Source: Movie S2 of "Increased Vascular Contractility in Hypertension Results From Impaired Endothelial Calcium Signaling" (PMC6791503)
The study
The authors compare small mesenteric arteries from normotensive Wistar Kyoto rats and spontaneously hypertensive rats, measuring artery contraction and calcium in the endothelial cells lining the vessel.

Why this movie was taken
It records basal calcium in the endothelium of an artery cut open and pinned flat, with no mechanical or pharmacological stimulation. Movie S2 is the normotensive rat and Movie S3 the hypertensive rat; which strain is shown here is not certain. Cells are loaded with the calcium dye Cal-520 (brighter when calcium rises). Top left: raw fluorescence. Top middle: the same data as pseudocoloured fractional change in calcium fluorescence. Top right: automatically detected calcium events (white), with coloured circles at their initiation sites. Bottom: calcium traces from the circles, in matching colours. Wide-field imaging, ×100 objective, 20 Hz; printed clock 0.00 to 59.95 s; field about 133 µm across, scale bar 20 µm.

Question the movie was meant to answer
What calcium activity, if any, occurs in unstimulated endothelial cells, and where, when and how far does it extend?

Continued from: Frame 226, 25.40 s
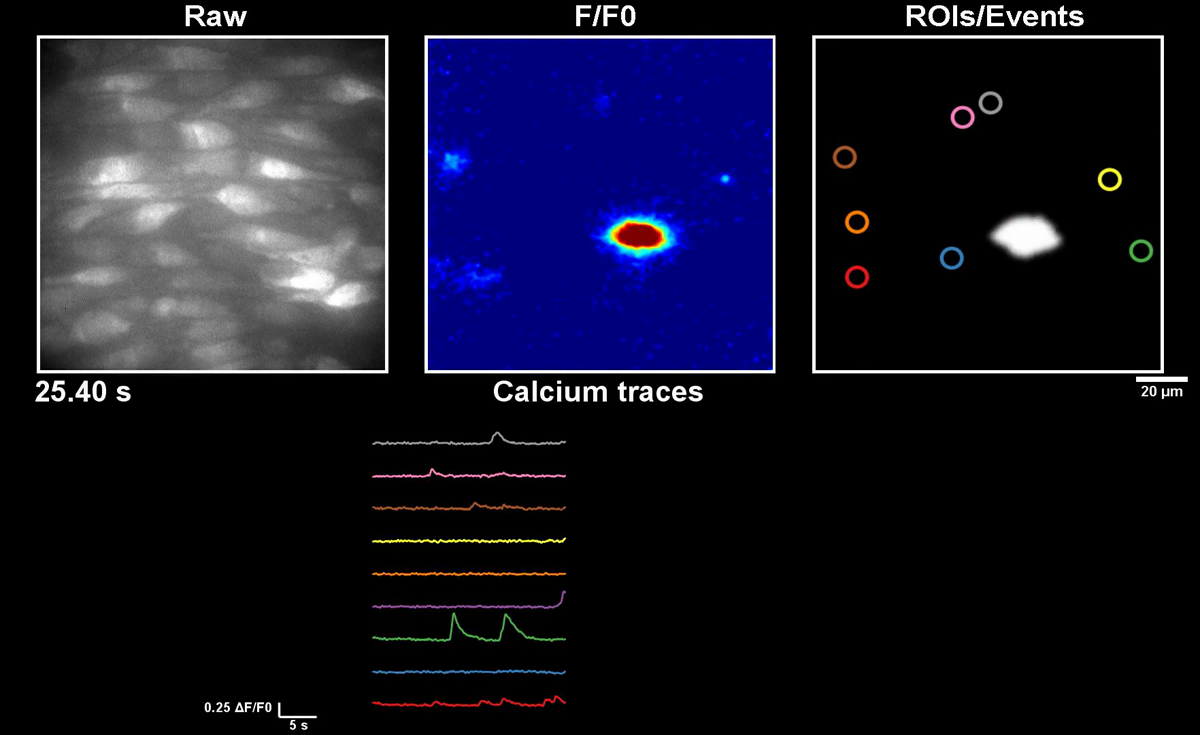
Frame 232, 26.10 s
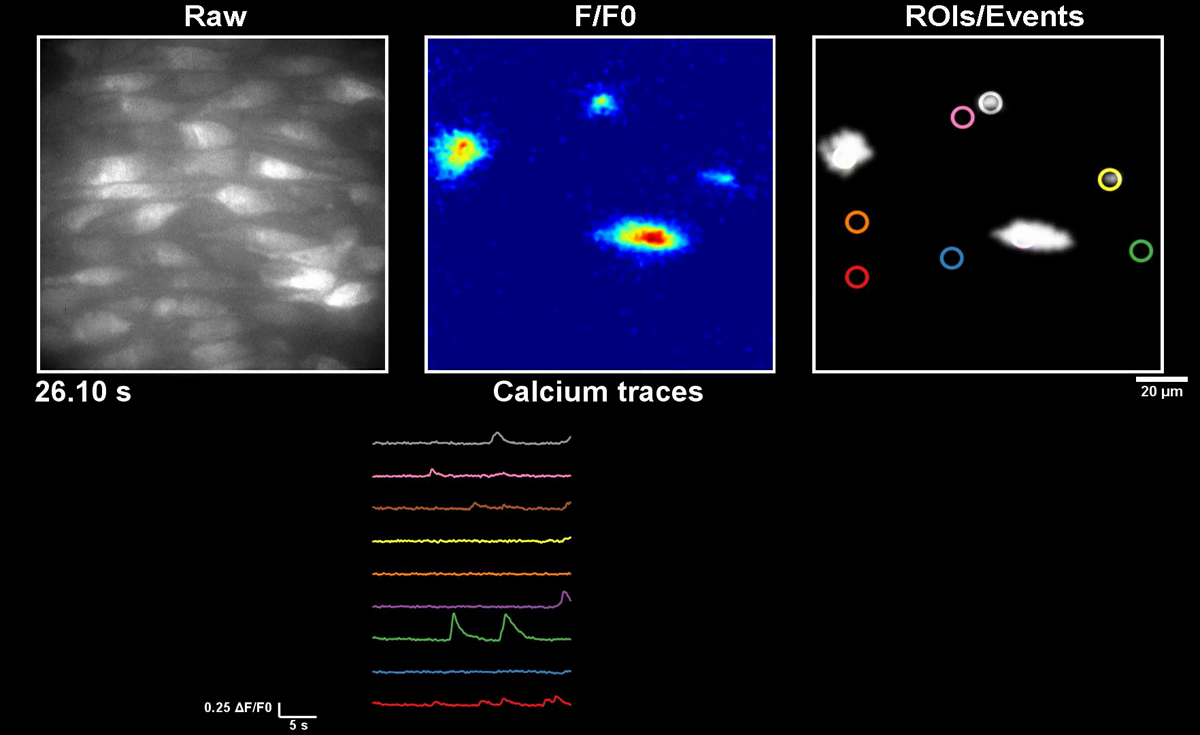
Four endothelial sites are now raised at once, each at a different stage. The mid-field cell has passed its peak: its trace is falling and the raised area is narrowing, yet its far end has reached about 5 µm further along the cell axis, and the strongest calcium has moved the same way. As in the third cell, release or diffusion probably continues outward while the origin recovers.

The focal site from 13.00 s is firing a third time and, unlike before, is spreading: from a faint glow it has grown to nearly 20 µm across, still climbing. This revises my reading of it as too weak to recruit neighbouring receptors. The cell that fired near 16.00 s is also restarting, while its neighbouring site 12 µm away again stays flat.

The tiny focus has instead smeared into a faint streak along its cell, more like diffusion than a growing wave. Quiet tissue still separates all four, so visible spread between cells does not explain their overlap.

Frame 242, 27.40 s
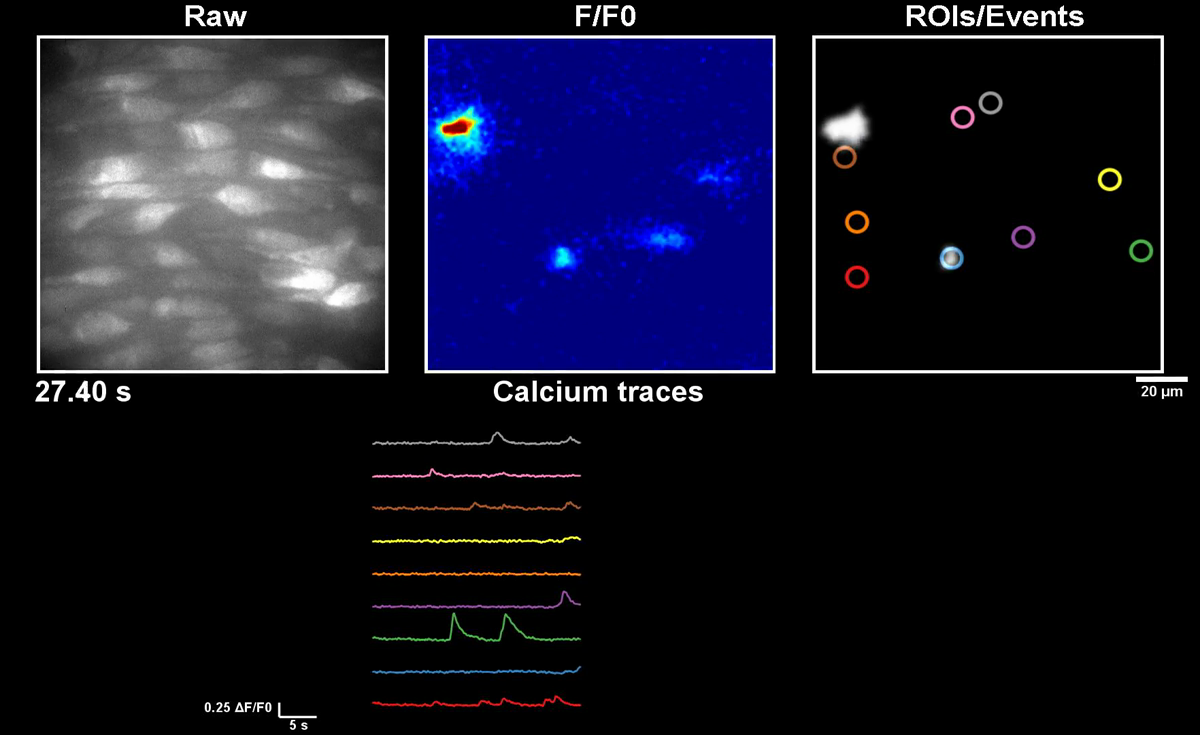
A release site beside the focal site from 13.00 s has opened again, just as that site's own event fades. The focal site's third event peaked and dimmed, its remaining calcium drifting away from the origin until little was left at 27.00 s. A fresh focus then appeared by 27.15 s and became intense by 27.40 s, about 12 µm from the circled origin and mostly across the cell axis. This is the same uncircled spot that lit at 18.90 s, and both times it followed the focal site's peak by just over a second. The focal site's first event had no such follower, so the link is not obligatory. The repeated order makes this the best candidate so far for one cell triggering its neighbour, perhaps through calcium or IP3 crossing gap junctions. A second release site in the same cell is equally possible, because the cell borders are unclear.

A previously silent site began its first event near 27.15 s and is now about 9 µm wide. It lies 28 µm from the mid-field cell, whose calcium had moved the opposite way, so direct triggering is unlikely. That cell is nearly clear, with its residue about 12 µm beyond its origin. The restart of the 16.00 s cell stayed local and is gone, while the tiny focus lingers as a faint streak.

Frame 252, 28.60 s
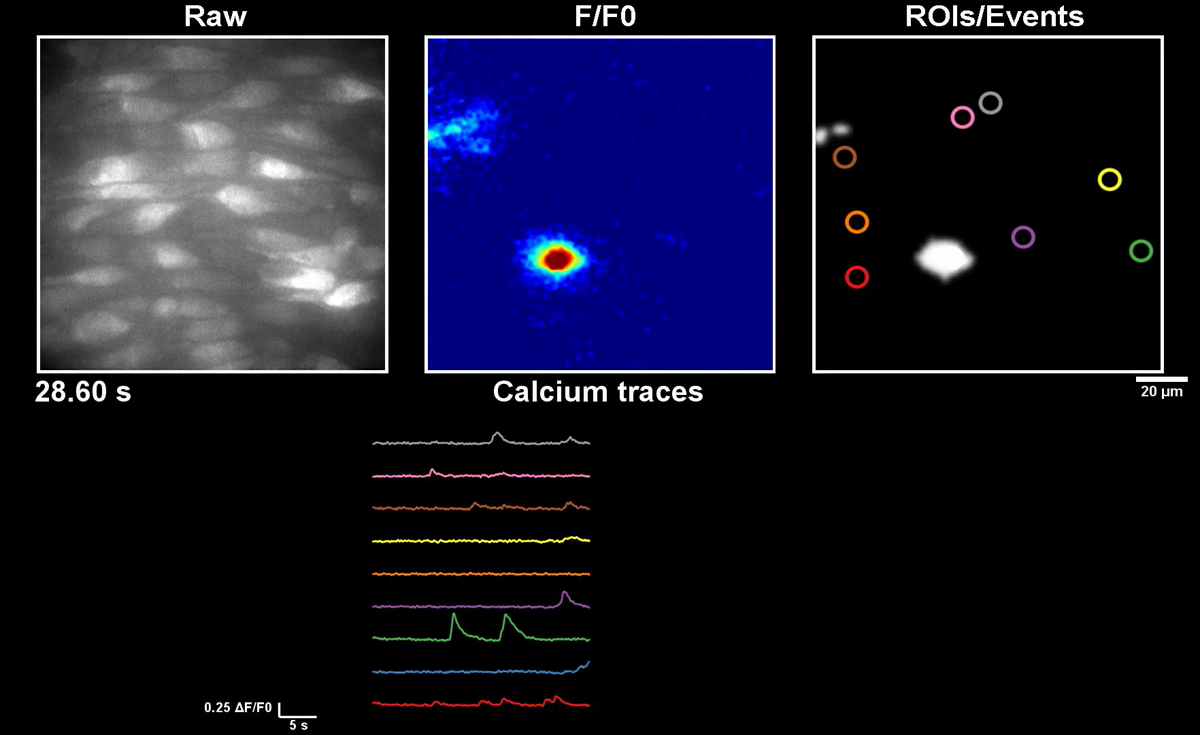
The newly active site has turned a small release into a large one. Its raised area stayed near 10 µm and its trace paused close to 0.1 ΔF/F0 until about 27.85 s. It then grew quickly from 28.00 s to roughly 23 µm along the cell axis and 17 µm across, with the trace near 0.2 and still climbing. This hesitation resembles the two-step rise at the edge site, and suggests the first release kept local calcium raised until enough IP3 receptors joined in; sustained entry could also contribute. Its strongest calcium remains within a few micrometres of the origin, and marked sites around it stay flat.

The sideways focus stretched into an oblique band, roughly along the cell axis, by 27.85 s, then faded rapidly to a patchy streak reaching the field edge. Because it ran beside the circled origin, whose trace stayed near baseline, a separate neighbouring cell now seems more likely, though what triggered it remains unresolved. The mid-field cell and the faint distant streak have essentially cleared.

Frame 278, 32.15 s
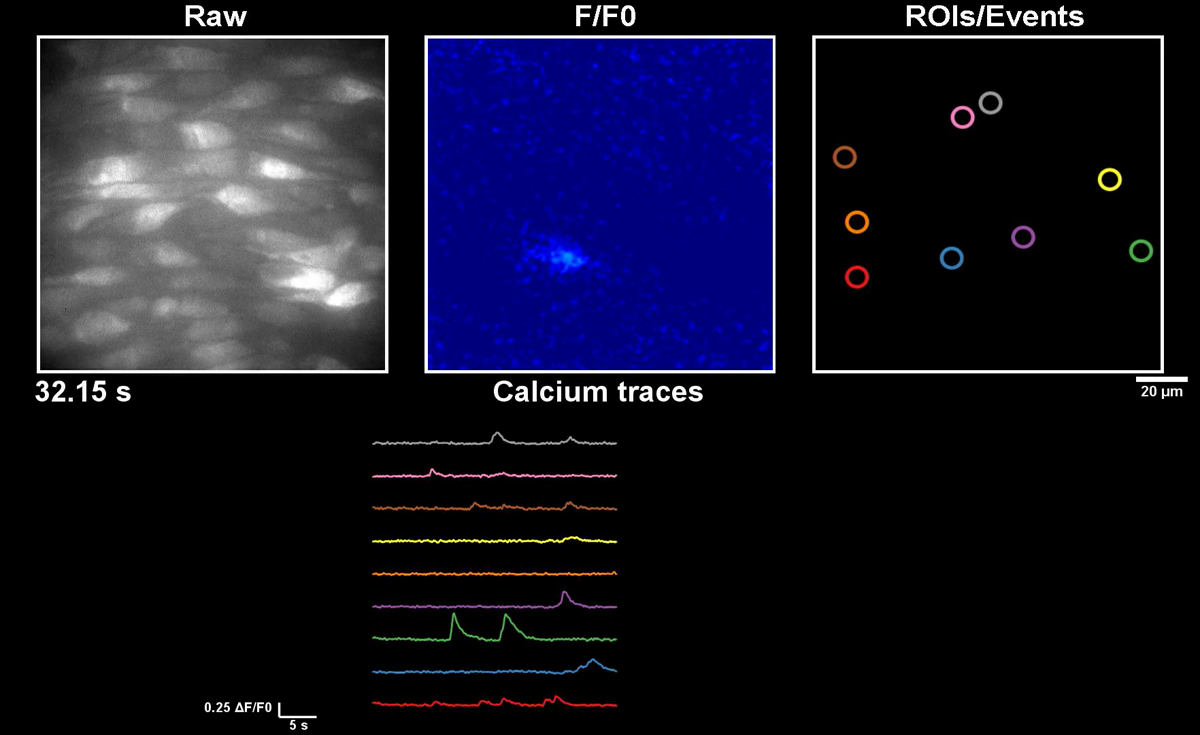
The sheet is settling back toward rest as its one large event ends and almost nothing replaces it. The hesitating site peaked near 29.2 s at about 0.2 ΔF/F0, with the raised area roughly 25 µm long, about the scale of one cell. Calcium then fell for some three seconds, and by 32.15 s only a faint haze along the cell axis remains. Unlike the third and mid-field cells, this cell did not clear its origin first: the last detected calcium, at 31.60 s, still sat at the initiation site. That suggests release stayed centred there, with weak spread or diffusion outward, while pumps cleared the thinner surroundings. Marked sites around it stayed flat, so transfer to neighbours is again not shown.

An uncircled focus appeared at another field corner by 29.80 s, about 60 µm away, and faded by roughly 31 s. Quiet tissue between makes it probably independent, though the field edge hides its full extent. The oblique streak has cleared too.

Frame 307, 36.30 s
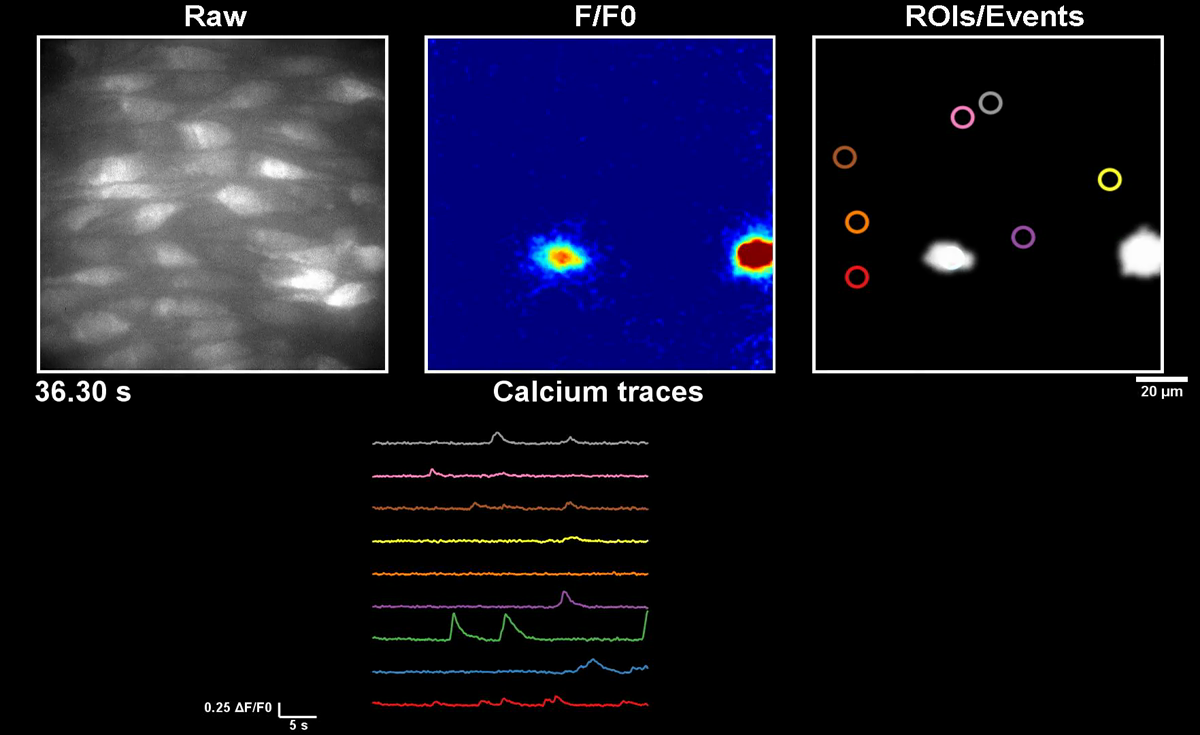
The third cell is firing again after a long silence, while the hesitating site holds a weaker, prolonged rise. The third cell's focus was only about 5 µm wide at 35.80 s. By 36.30 s it spans roughly 20 µm, cut off by the field edge, and its trace is near 0.5 ΔF/F0 with no turn down yet. This onset comes about 19 s after the last one, against 6 s before, so store refilling alone does not set a fixed rhythm; chance opening of IP3 receptors probably contributes.

The hesitating site still carried a faint haze at 33.50 s and restarted near 34 s. It has stayed close to 0.1 ΔF/F0 for about two seconds while lengthening slowly to nearly 20 µm. Release or entry is probably balanced by removal, at the level where its first event paused before surging.

The two sites lie 72 µm apart, and the marked site between them stays flat, so they are probably independent. The edge site that had fired four times also blipped near 33 s, but stayed faint and local.

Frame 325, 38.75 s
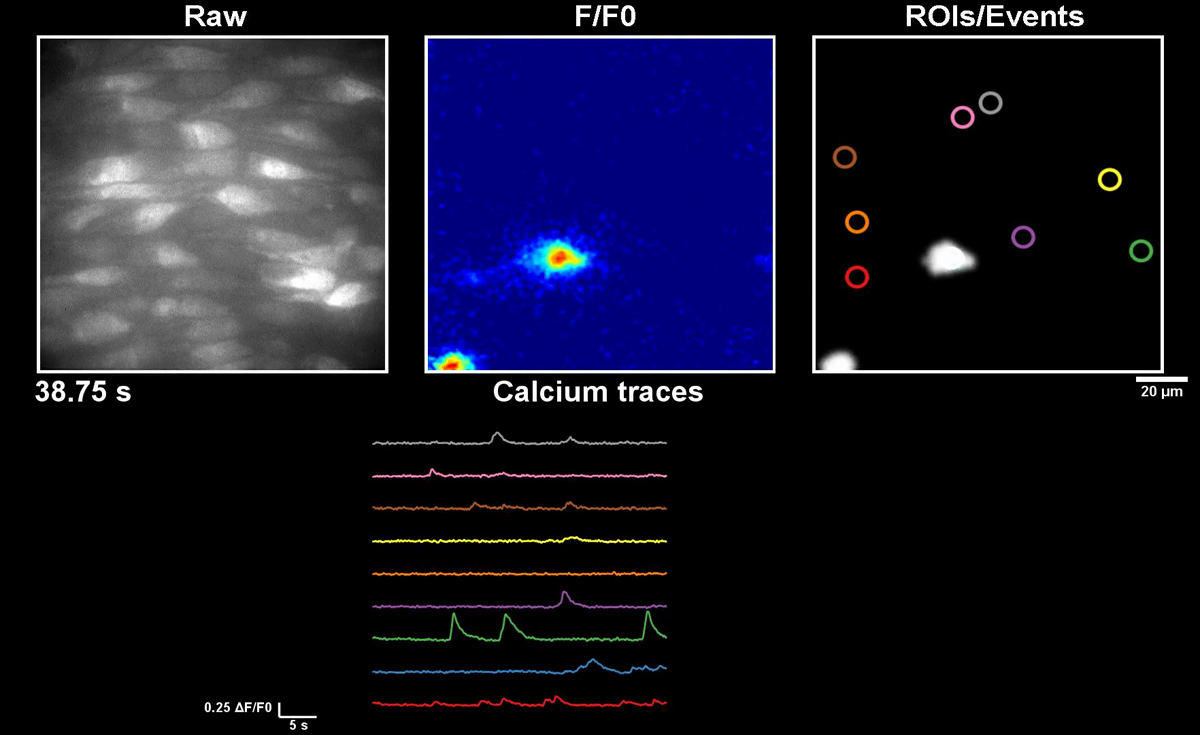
The third cell has finished another near-copy of its earlier events, while the hesitating site keeps pulsing without surging. The third cell peaked at just over 0.5 ΔF/F0 soon after 36.3 s. Its origin then cleared first, with calcium lingering toward the field edge until about 38.25 s, as before. A 19 s rest gave about the same peak as a 6 s rest, so its releasable calcium had probably already recovered by 6 s.

The hesitating site has stayed raised for nearly five seconds around 0.1 ΔF/F0. Its area shrank to about 15 µm near 37 s, widened to over 20 µm by 37.85 s, then contracted slightly. This waxing and waning suggests repeated small releases more than steady entry, and shows that a pause at this level need not lead to a surge.

The repeatedly active edge site blipped near 37.1 s and smeared faintly; quiet tissue initially separated it from the hesitating site. A corner focus, absent at 38.25 s, is now strong, probably where the corner event near 30 s occurred.

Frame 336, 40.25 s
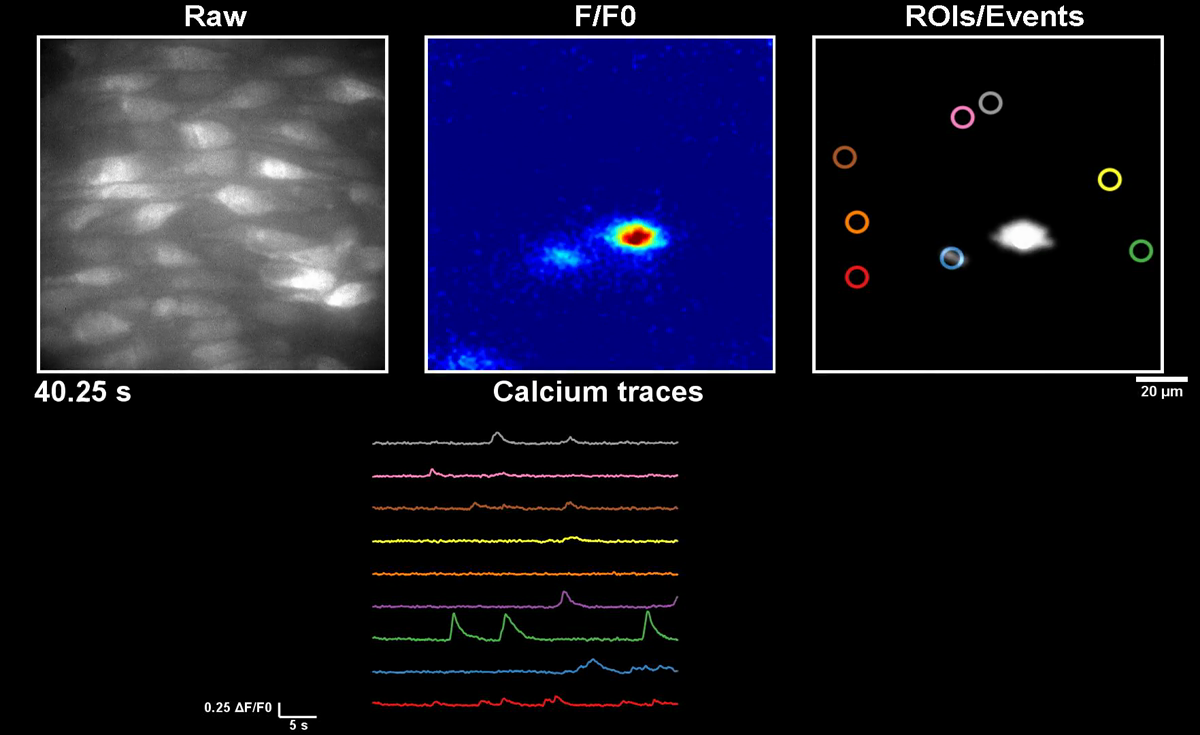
The mid-field cell is repeating its first event about 15 s later, again building from a weak release to a rapid rise. Its site glowed faintly from about 39.2 s and stayed small until 39.60 s. By 40.00 s it was a bright focus, and by 40.25 s the raised area is about 23 µm long, stretched along the cell axis, with the trace near 0.2 ΔF/F0 and climbing. The slow start and sudden growth again fit a few IP3 receptors recruiting others once local calcium is high enough.

The hesitating site, 28 µm away, is fading after some six seconds and shrinking back onto its origin, as in its first event. Their faint edges nearly meet, but no wave crossed the gap, and last time the mid-field cell fired first, so triggering is possible but unproven.

The corner event peaked near 39 s, spread along the field edge to roughly 20 µm, then faded to a haze displaced from the corner, suggesting outward spread within that cell.

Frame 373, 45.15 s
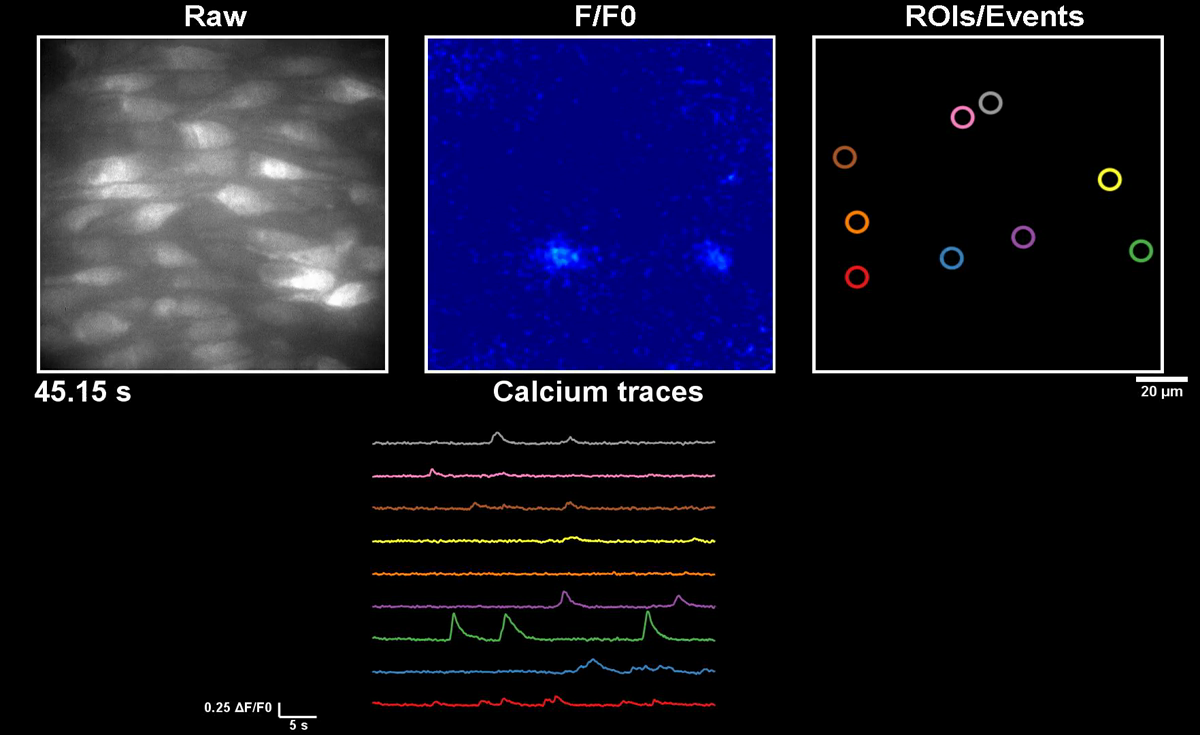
The mid-field cell's second event has set off, or coincided with, new releases at both ends of its spreading calcium. By 41.05 s its peak had passed and calcium had stretched both ways. Toward the hesitating site, about 17 µm from the origin, calcium first rose slightly and then, from 41.4 s, concentrated into a compact focus that by 41.70 s was brighter than the fading origin. Diffusion cannot concentrate calcium like that, so IP3 receptors there probably opened, perhaps sensitised by the arriving calcium. Whether they belong to the same cell or an end-to-end neighbour is unclear. In the first event calcium mainly moved the other way, so this cell has no fixed route.

A fainter uncircled focus lit from about 41.5 s just beyond the opposite tip, over 30 µm from the origin and about 14 µm from the third cell's site. It has stayed raised for over three seconds while that site's trace is flat, which suggests repeated release or entry.

Only residue remained in the mid-field cell at 42.70 s. The hesitating site, nearly clear by then, restarted by 43.50 s, peaked weakly near 44.5 s and is fading. The site of the tiny focus seen at 25.40 s also blipped near 42.5 s, and a faint corner patch came and went. Both stayed local.

